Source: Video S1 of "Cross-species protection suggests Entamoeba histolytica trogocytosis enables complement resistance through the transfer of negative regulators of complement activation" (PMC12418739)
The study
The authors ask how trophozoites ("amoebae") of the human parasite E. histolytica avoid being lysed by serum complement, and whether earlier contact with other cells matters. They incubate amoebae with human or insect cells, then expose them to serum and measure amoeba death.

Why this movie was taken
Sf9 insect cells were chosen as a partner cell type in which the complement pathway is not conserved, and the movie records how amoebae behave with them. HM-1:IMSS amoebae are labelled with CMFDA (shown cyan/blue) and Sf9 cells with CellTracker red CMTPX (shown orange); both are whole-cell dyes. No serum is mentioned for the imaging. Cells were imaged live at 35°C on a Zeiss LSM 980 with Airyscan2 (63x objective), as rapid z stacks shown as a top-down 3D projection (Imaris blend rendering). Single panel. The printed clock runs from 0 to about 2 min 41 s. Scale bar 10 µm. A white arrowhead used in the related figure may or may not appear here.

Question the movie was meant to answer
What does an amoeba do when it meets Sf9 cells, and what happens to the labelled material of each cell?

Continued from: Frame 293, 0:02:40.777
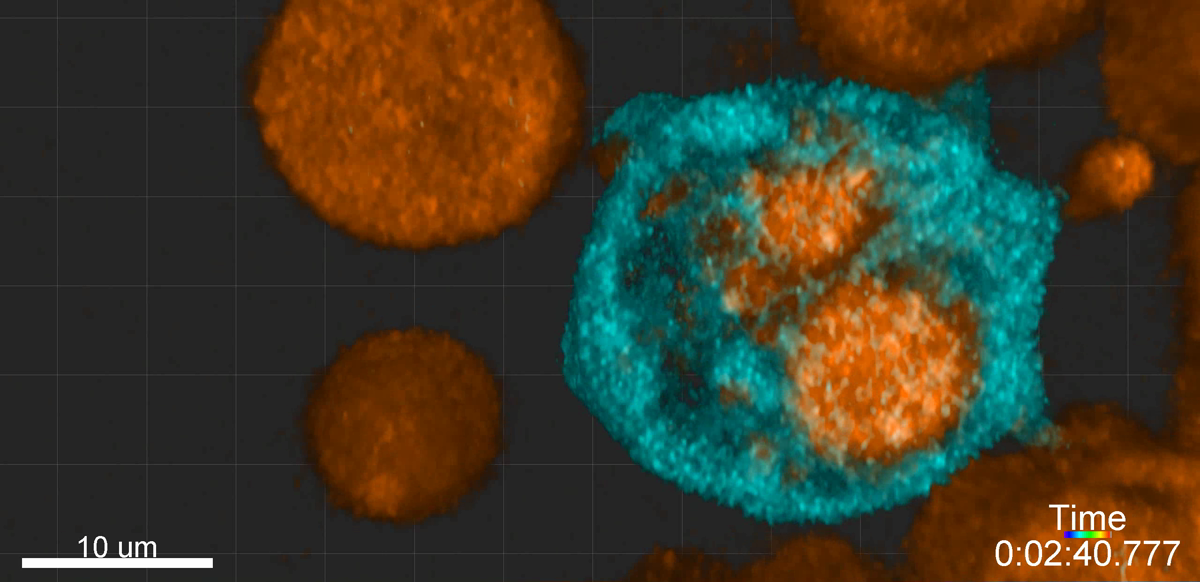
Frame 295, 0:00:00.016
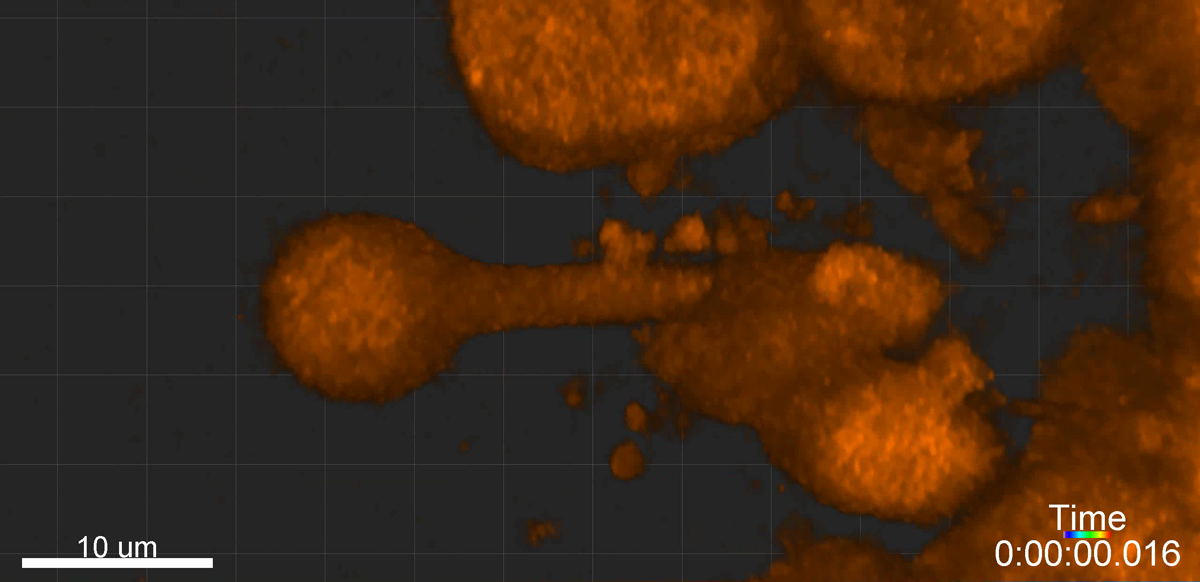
The amoeba has already drawn much of this Sf9 cell inside as the recording begins. The clock has returned to the start and CMFDA is no longer displayed, so the amoeba has not vanished; only CMTPX-labelled material is visible. The rounded prey, about 10 µm across, tapers smoothly into a tube some 3 µm wide and about 14 µm long, which leads to a broad body beside the large inclusion. This dumbbell shape fits a trogocytic tunnel or prey squeezed through a tight phagocytic cup, probably by actomyosin force, with its outer part still unswallowed.

With CMFDA displayed, the amoeba's cytoplasm covers the outer half of this tube at the same clock time, so gaps along the strand in that view need not be breaks in the prey. The tube and body could still merely overlap in depth.

Fragments of 1–2 µm nearby fall within the outline that CMFDA gives the amoeba at this time, so most are probably earlier bites inside it, although material just above or below would look the same.

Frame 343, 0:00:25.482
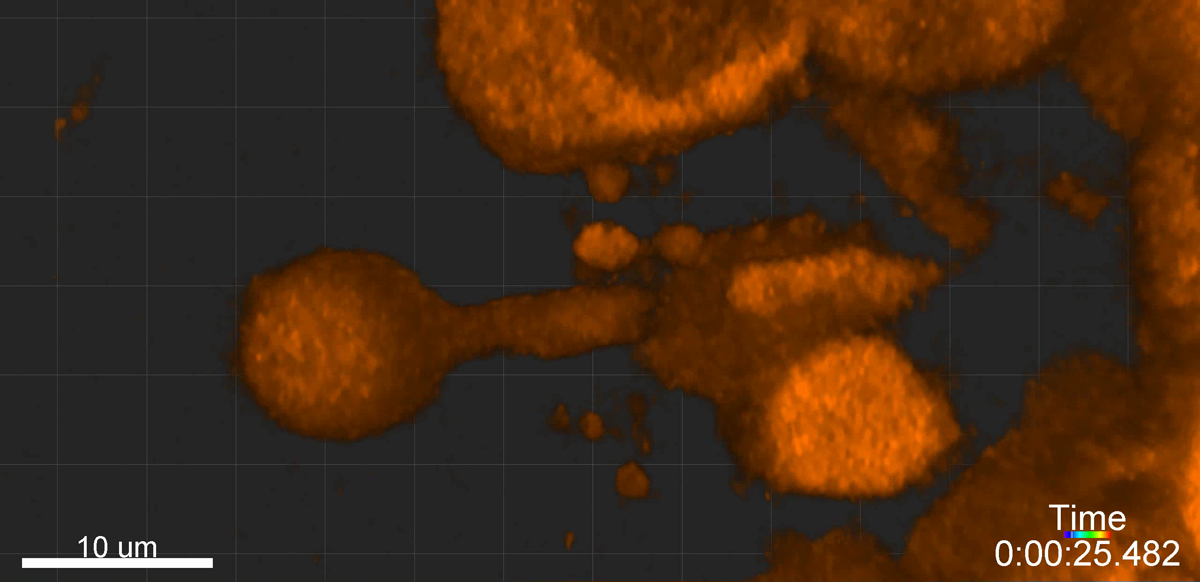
The amoeba keeps a continuous tube of prey running into its body but does not visibly swallow more of it. The CMTPX-positive tube stays joined to the outer Sf9 cell, first broadens to about 3.5 µm, then thins near the cell to just under 3 µm while bulging a little further in, perhaps where a contractile actin ring grips it. The outer part remains about 10 µm across, so the process looks stalled or slow. The tube's exposed length falls from about 14 to 11 µm, but mainly because the deeper body moves toward the prey and overlies its inner end, so this is not evidence of uptake.

Deeper inside, the large inclusion loses its side lobe by about 8 s, rounds up and moves about 3 µm toward the outer prey, probably through membrane tension and cytoplasmic flow. The inclusion beside it lengthens from about 6 to 11 µm, perhaps stretched by that flow. However, a neighbouring Sf9 cell hollows out over the same period, so a depth shift could be exposing more of both inclusions.

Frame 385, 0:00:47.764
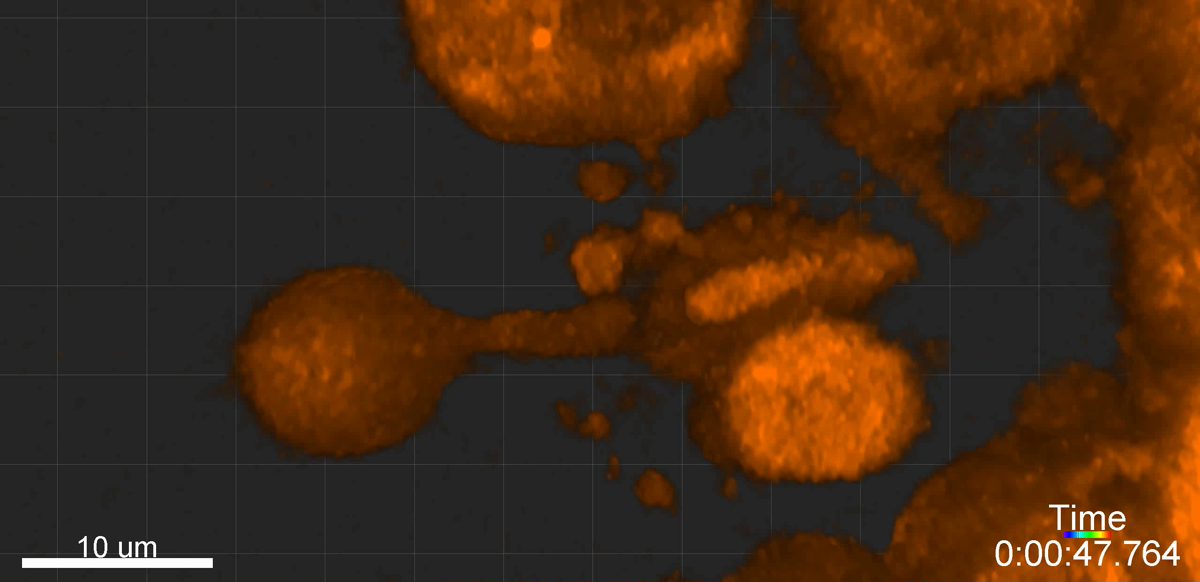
The amoeba appears to be tightening around its prey tube while still swallowing little or nothing. The CMTPX-positive tube thins gradually from nearly 3 to about 2 µm and shortens slightly, yet stays joined to the outer Sf9 cell. A contracting actomyosin ring could squeeze it this way, as could stretching. The outer cell remains about 10 µm across, but the volume leaving the tube is too small to change its diameter visibly, so the direction of transfer is unknown.

At the tube's inner end, a narrow dim seam appears, which could mark early constriction or merely the fainter body overlying it in depth. The elongated body about 12 µm long beyond the seam may be the tube's own inner part passing beneath that body, or a separate inclusion.

That body tilts and moves with the large inclusion almost 2 µm toward the prey, consistent with cytoplasmic flow, although neighbouring Sf9 cells drift similarly.

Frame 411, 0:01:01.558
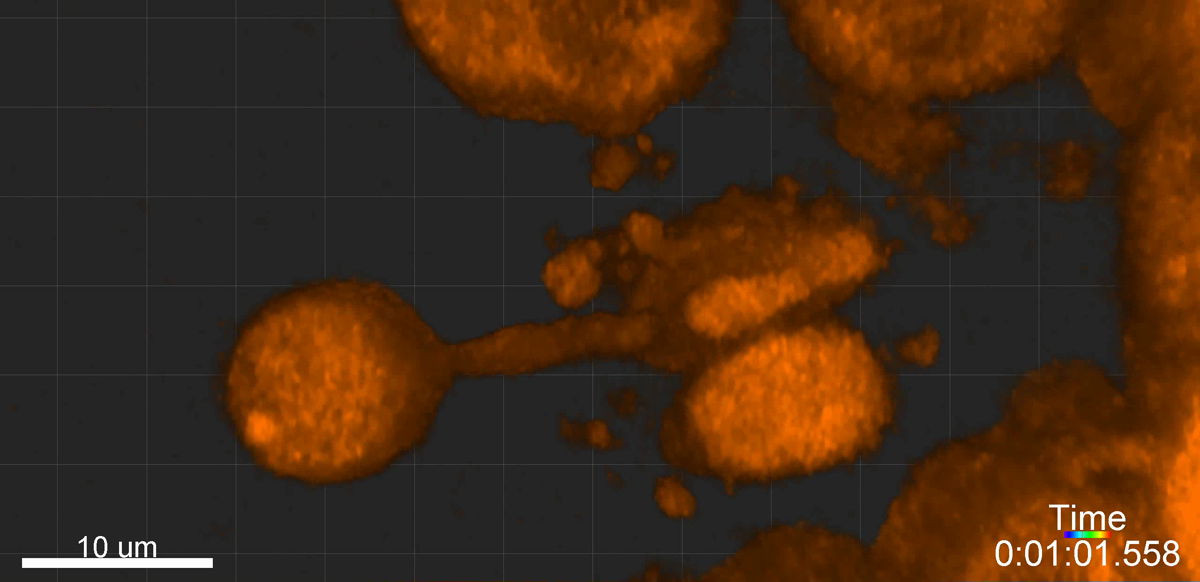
The amoeba keeps the prey under tension through the tube, but neither cuts it nor visibly takes in more. The tapered shoulder of the outer Sf9 cell rounds off as the CMTPX-positive tube lengthens from roughly 10 to 11 µm. The tube stays about 2 µm wide and is narrowest, near 1.7 µm, beside the prey, so cortex and cytoplasm there were probably drawn into a longer, tighter neck. The outer cell remains about 10 µm across, and some of the extra length could be tube newly exposed at its inner end.

The seam there becomes an overlap with the fainter body rather than a gap, weakening my early-constriction reading.

The prey and tube pivot sideways by about 1 µm. Neighbouring Sf9 cells share the small shift along the tube's length but not this sideways swing, so it is not simple drift.

Inside, the large inclusion moves nearly 2 µm toward the prey and becomes more oval, while the elongated one shortens to about 10 µm from its far end. Cytoplasmic flow and pressure from the contracting cortex could compress both, although tilting would also shorten the elongated one.

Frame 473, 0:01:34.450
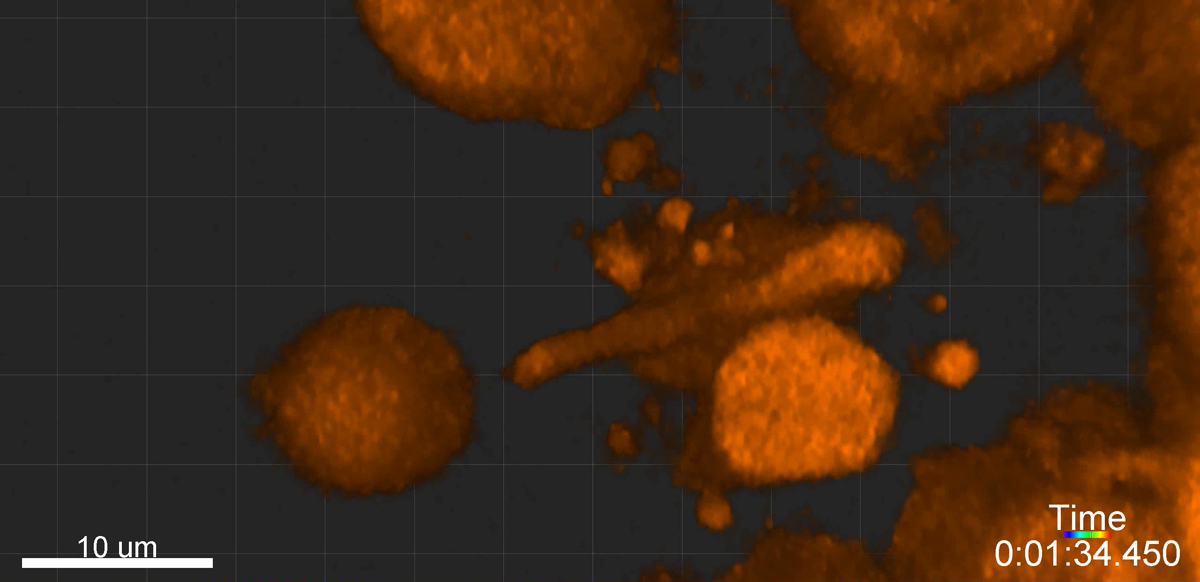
The amoeba bites through its prey tube, and without CMFDA covering the site, scission (trogocytosis) is the best reading. The CMTPX-positive tube keeps a width of about 2 µm until about 1:13, narrows beside the outer Sf9 cell to under 1 µm by 1:18, persists as a bare thread until 1:20 and parts at about 1:21. This local, rapid pinch fits actomyosin constriction followed by membrane fission. The freed end changes from pointed to blunt and the prey's shoulder rounds off, as expected if both membranes reseal. The prey brightens and looks nearly 11 µm across before the cut, then dims and looks about 10 µm afterwards. Because size and brightness change together, a depth effect is likelier than loss of volume.

Just before the cut, the tube lines up with the elongated inclusion and they read as one strand about 23 µm long, so both are probably one piece of prey, although overlap remains possible. The gap between the cut ends reaches about 2 µm.

From about 1:24 the strand's freed end and the severed prey both move about 3 µm inward, and from about 1:29 a neighbouring Sf9 cell moves the opposite way, so adhesion probably outlasts the bite.

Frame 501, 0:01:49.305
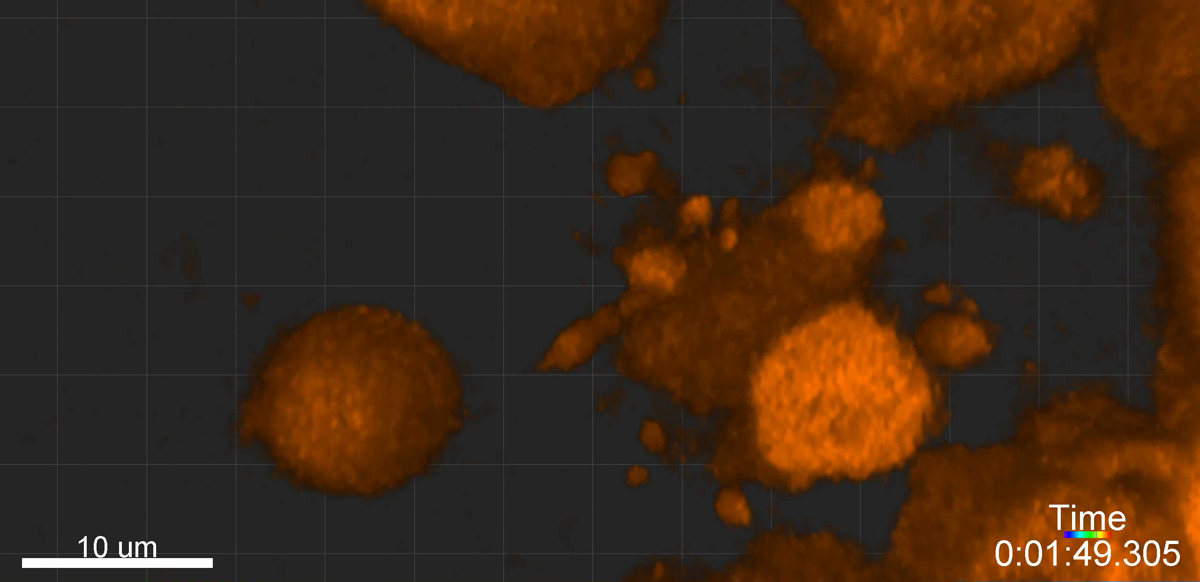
The amoeba appears to be breaking its bitten-off strand into smaller pieces. The strand is continuous until about 1:37, then its middle fades into a diffuse CMTPX-positive mass by 1:44. Its blunt end rounds into a body 4–5 µm across, while the end nearest the severed prey remains a spindle about 4 µm long. Membrane tension and endosome fission could do this, but the haze was already there beneath the strand, so the middle may have tilted or sunk into it, and dye release by digestion is also possible.

The spindle moves about 2 µm inward as the Sf9 cell drifts about 1 µm outward, which more than doubles their gap, from about 2 to 5 µm. That supports true separation. The prey stays round, 10–11 µm across.

The large inclusion flows about 2 µm away from the prey and comes up against a small inclusion lying between it and the amoeba's far margin. That small inclusion flattens to nearly 4 µm long and dims, probably pressed between the two or sinking out of view. It is already inside the amoeba, and differs from the body that the amoeba's projection touches outside the margin.

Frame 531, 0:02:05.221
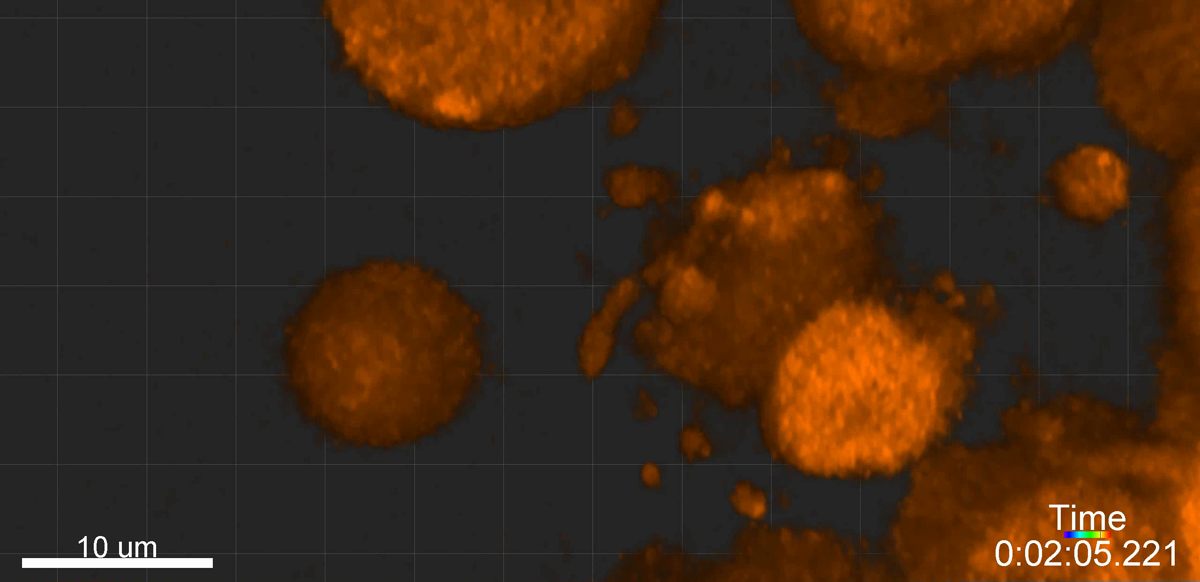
The amoeba draws its bitten-off spindle deeper as it retracts that side, and the severed Sf9 cell follows. The spindle's freed tip creeps inward through the interval, faster after about 1:54, by 2–3 µm in all, and the prey moves a similar distance, partly sideways. The gap peaks near 6 µm at about 1:59, then settles at about 5.5 µm. It contains no visible CMTPX, so the tether seen with CMFDA is probably amoeba membrane and cytoplasm, not uncut prey. The prey rounds to about 10 µm.

The spindle first stays continuous with material deeper inside, over 6 µm long, then thins at its inner end by 2:05, so it may only now be separating fully. The 4–5 µm rounded body spreads into irregular patches along the diffuse mass, and a nearby inclusion dims as it moves inward. Fragmentation, mixing or rotation could explain both.

The second Sf9 cell's drawn-out edge rounds up, consistent with the flank cone letting go; the CMTPX-positive fragments beside it were present before, so they are not fresh nibbles.

The small inclusion near the far margin now overlaps the large one. Both were already inside the amoeba, so this is crowding or stacking in depth rather than new uptake.

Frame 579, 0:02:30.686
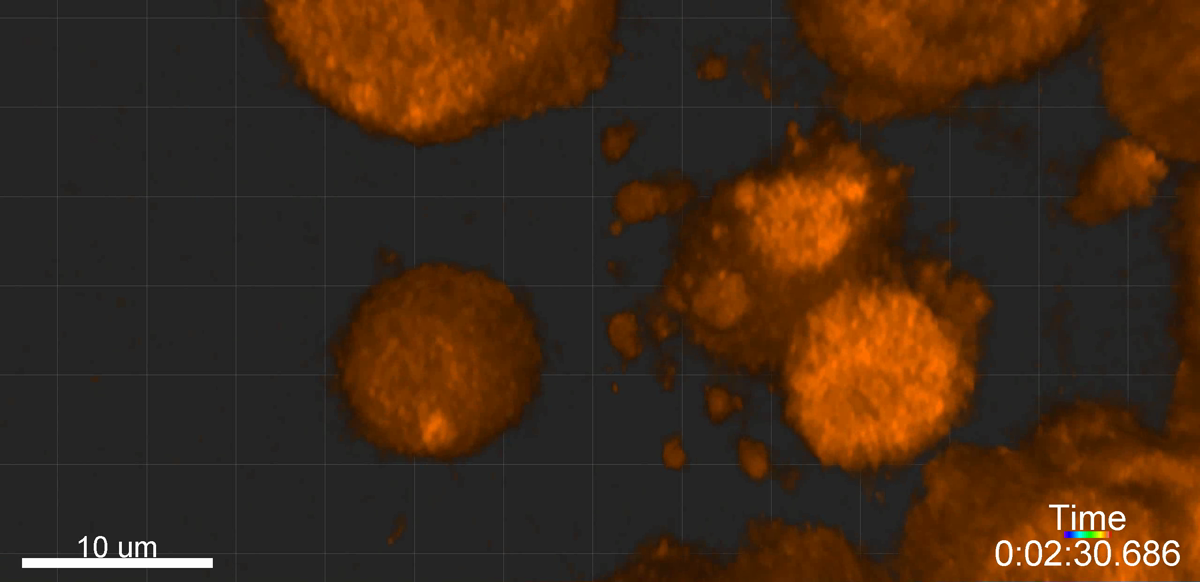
The amoeba holds the severed Sf9 cell close while the bitten-off piece rounds up inside it. The prey moves nearly 3 µm inward by about 2:16. The second Sf9 cell shifts the same way over much of that time, so flow may have carried both. The prey then stays put while the second cell slides 3–4 µm the other way, which drift does not explain, so adhesion is probably holding the prey. No CMTPX bridges the nearly 4 µm gap to the spindle, so the contact seen with CMFDA brings no renewed ingestion. The prey remains about 10 µm across.

The spindle shortens from about 5 to under 3 µm, with small fragments left near its inner end. Membrane tension, with or without fission, could round such an endosome, though tilting would also shorten it.

Deeper inside, the patches gradually become a brighter 5–6 µm body. Bright spots keep their places at its edges, favouring one compartment rotating or rising into view over phagosomes fusing.

Beyond the far margin, a small CMTPX-positive body stretches a tail toward the amoeba after about 2:22, consistent with a tether, but is not taken up.

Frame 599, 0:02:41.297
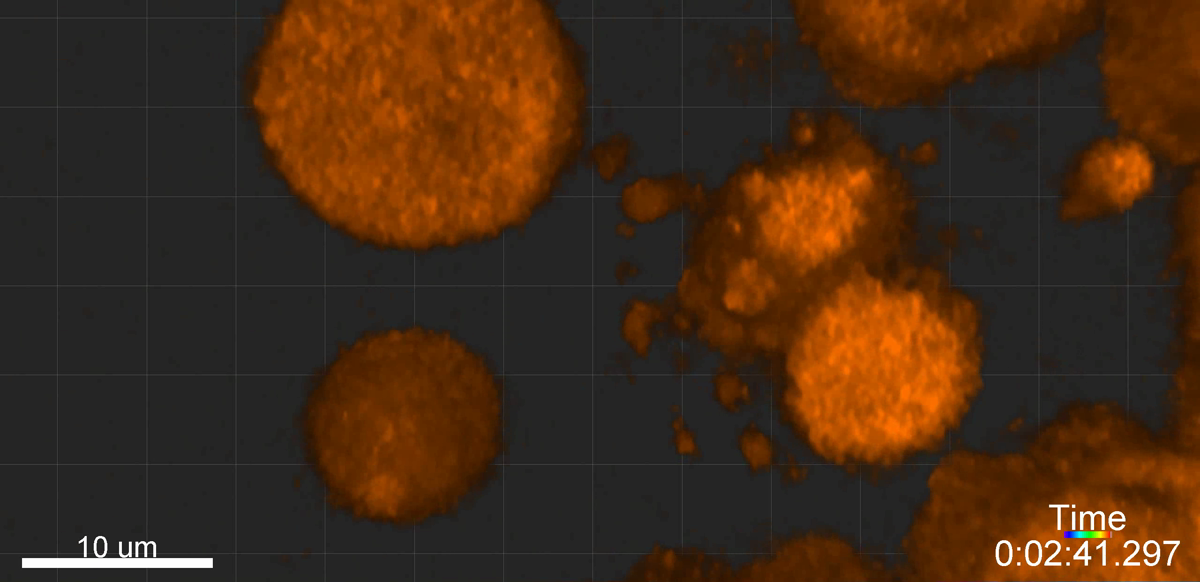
The amoeba lets the bitten Sf9 cell go and keeps its mouthful. The severed cell begins to move off at about 2:34 and slides almost 4 µm in all, and its gap from the shortened CMTPX-positive spindle widens from about 4 to over 7 µm with no strand between them. The second Sf9 cell moves about 5 µm over the interval, most of it in a lurch after 2:37, as its drawn-out corner rounds up, which fits adhesion giving way and cortical tension restoring its shape. Fluid flow probably carries both, since the amoeba's inclusions barely move.

The severed cell stays round and about 10 µm across, so it has probably resealed, although CMTPX cannot prove survival.

Inside, the large inclusion and the 5–6 µm body persist, while a 2–3 µm inclusion moves about 1.5 µm inward and becomes irregular. The spindle also shifts about 1 µm inward. Beyond the far margin, the small body dims, then returns brighter and rounder with its tail, probably bobbing in depth rather than being eaten.

Overall, the movie supports trogocytosis of Sf9 cells, but does not test surface display or complement resistance.

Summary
*E. histolytica* feeds by adhering to a cell, known from other work to involve the Gal/GalNAc lectin, and using actin-driven force to swallow it or bite off pieces. The movie shows the same 2 min 41 s twice, first with CMFDA and CMTPX, then CMTPX alone. At 0:00 the amoeba already holds ingested Sf9 material, including an inclusion nearly 10 µm across, and a tube of prey, like the trogocytic tunnels described elsewhere [PMC5524646], runs into it from an Sf9 cell at its narrow end. CMFDA-labelled cytoplasm hides parts of this tube in the first showing, but it is unbroken until the cut. It thins from about 3 to 2 µm by 0:48, then narrows beside the prey to under 1 µm by 1:18 and parts at about 1:21, probably by actomyosin constriction and membrane scission. The freed strand, about 23 µm long, appears to break up or round up from about 1:37, leaving a spindle and a deeper rounded body. Amoeba and severed cell stay associated until about 2:34, when the cell moves away and the amoeba, shortened from about 34 to 27 µm and rounder, keeps its inclusions.

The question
The movie answers this partly. The amoeba holds an Sf9 cell by a narrow tube, severs it and retains CMTPX-labelled material, which best fits trogocytosis. The CMTPX-only frame at 1:01 shows the tube, those from 1:18 to 1:22 its severing, and 1:27 with CMFDA the strand inside the amoeba. At 2:41 the cells are apart and the inclusions remain. CMFDA stays largely with the amoeba; no clear transfer to Sf9 cells is visible. First contact and most of the uptake precede the recording, and only one amoeba is followed. Whole-cell dyes cannot show whether Sf9 membrane proteins reach the amoeba's surface, and complement resistance is not tested.

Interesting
1. The bitten Sf9 cell is only about 10 µm across, whereas the second Sf9 cell is about 17 µm, roughly five times its volume. Earlier bites may have shrunk it, or amoebae may choose small or dying cells. Confidence in the size difference is high, in its cause low. Track prey volume from first contact, with a viability dye.

2. The amoeba and severed cell stay associated for about 70 s after the cut, linked at times by a thin CMFDA-bearing tether. Twice the severed cell follows or holds to the amoeba while a neighbour moves the other way, but its return at about 2:07 to 2:16 coincides with a similar shift of that neighbour. Adhesion may outlast scission and permit repeated bites. Confidence is moderate, because flow moves cells too. Add galactose after scission and compare detachment times.

3. The amoeba contains both a 10 µm inclusion and a bitten strand that later seems to round up. It may swallow and nibble the same prey type, and its endosomes may remodel within a minute. In the study's second example, drawn-out Sf9 material also becomes a separate rounded body inside the amoeba within about 20 s. Confidence is moderate for mixed feeding, and low to moderate for remodelling, because rotation mimics it here. Image amoebae from first contact with phagosome-membrane markers and full 3D segmentation.

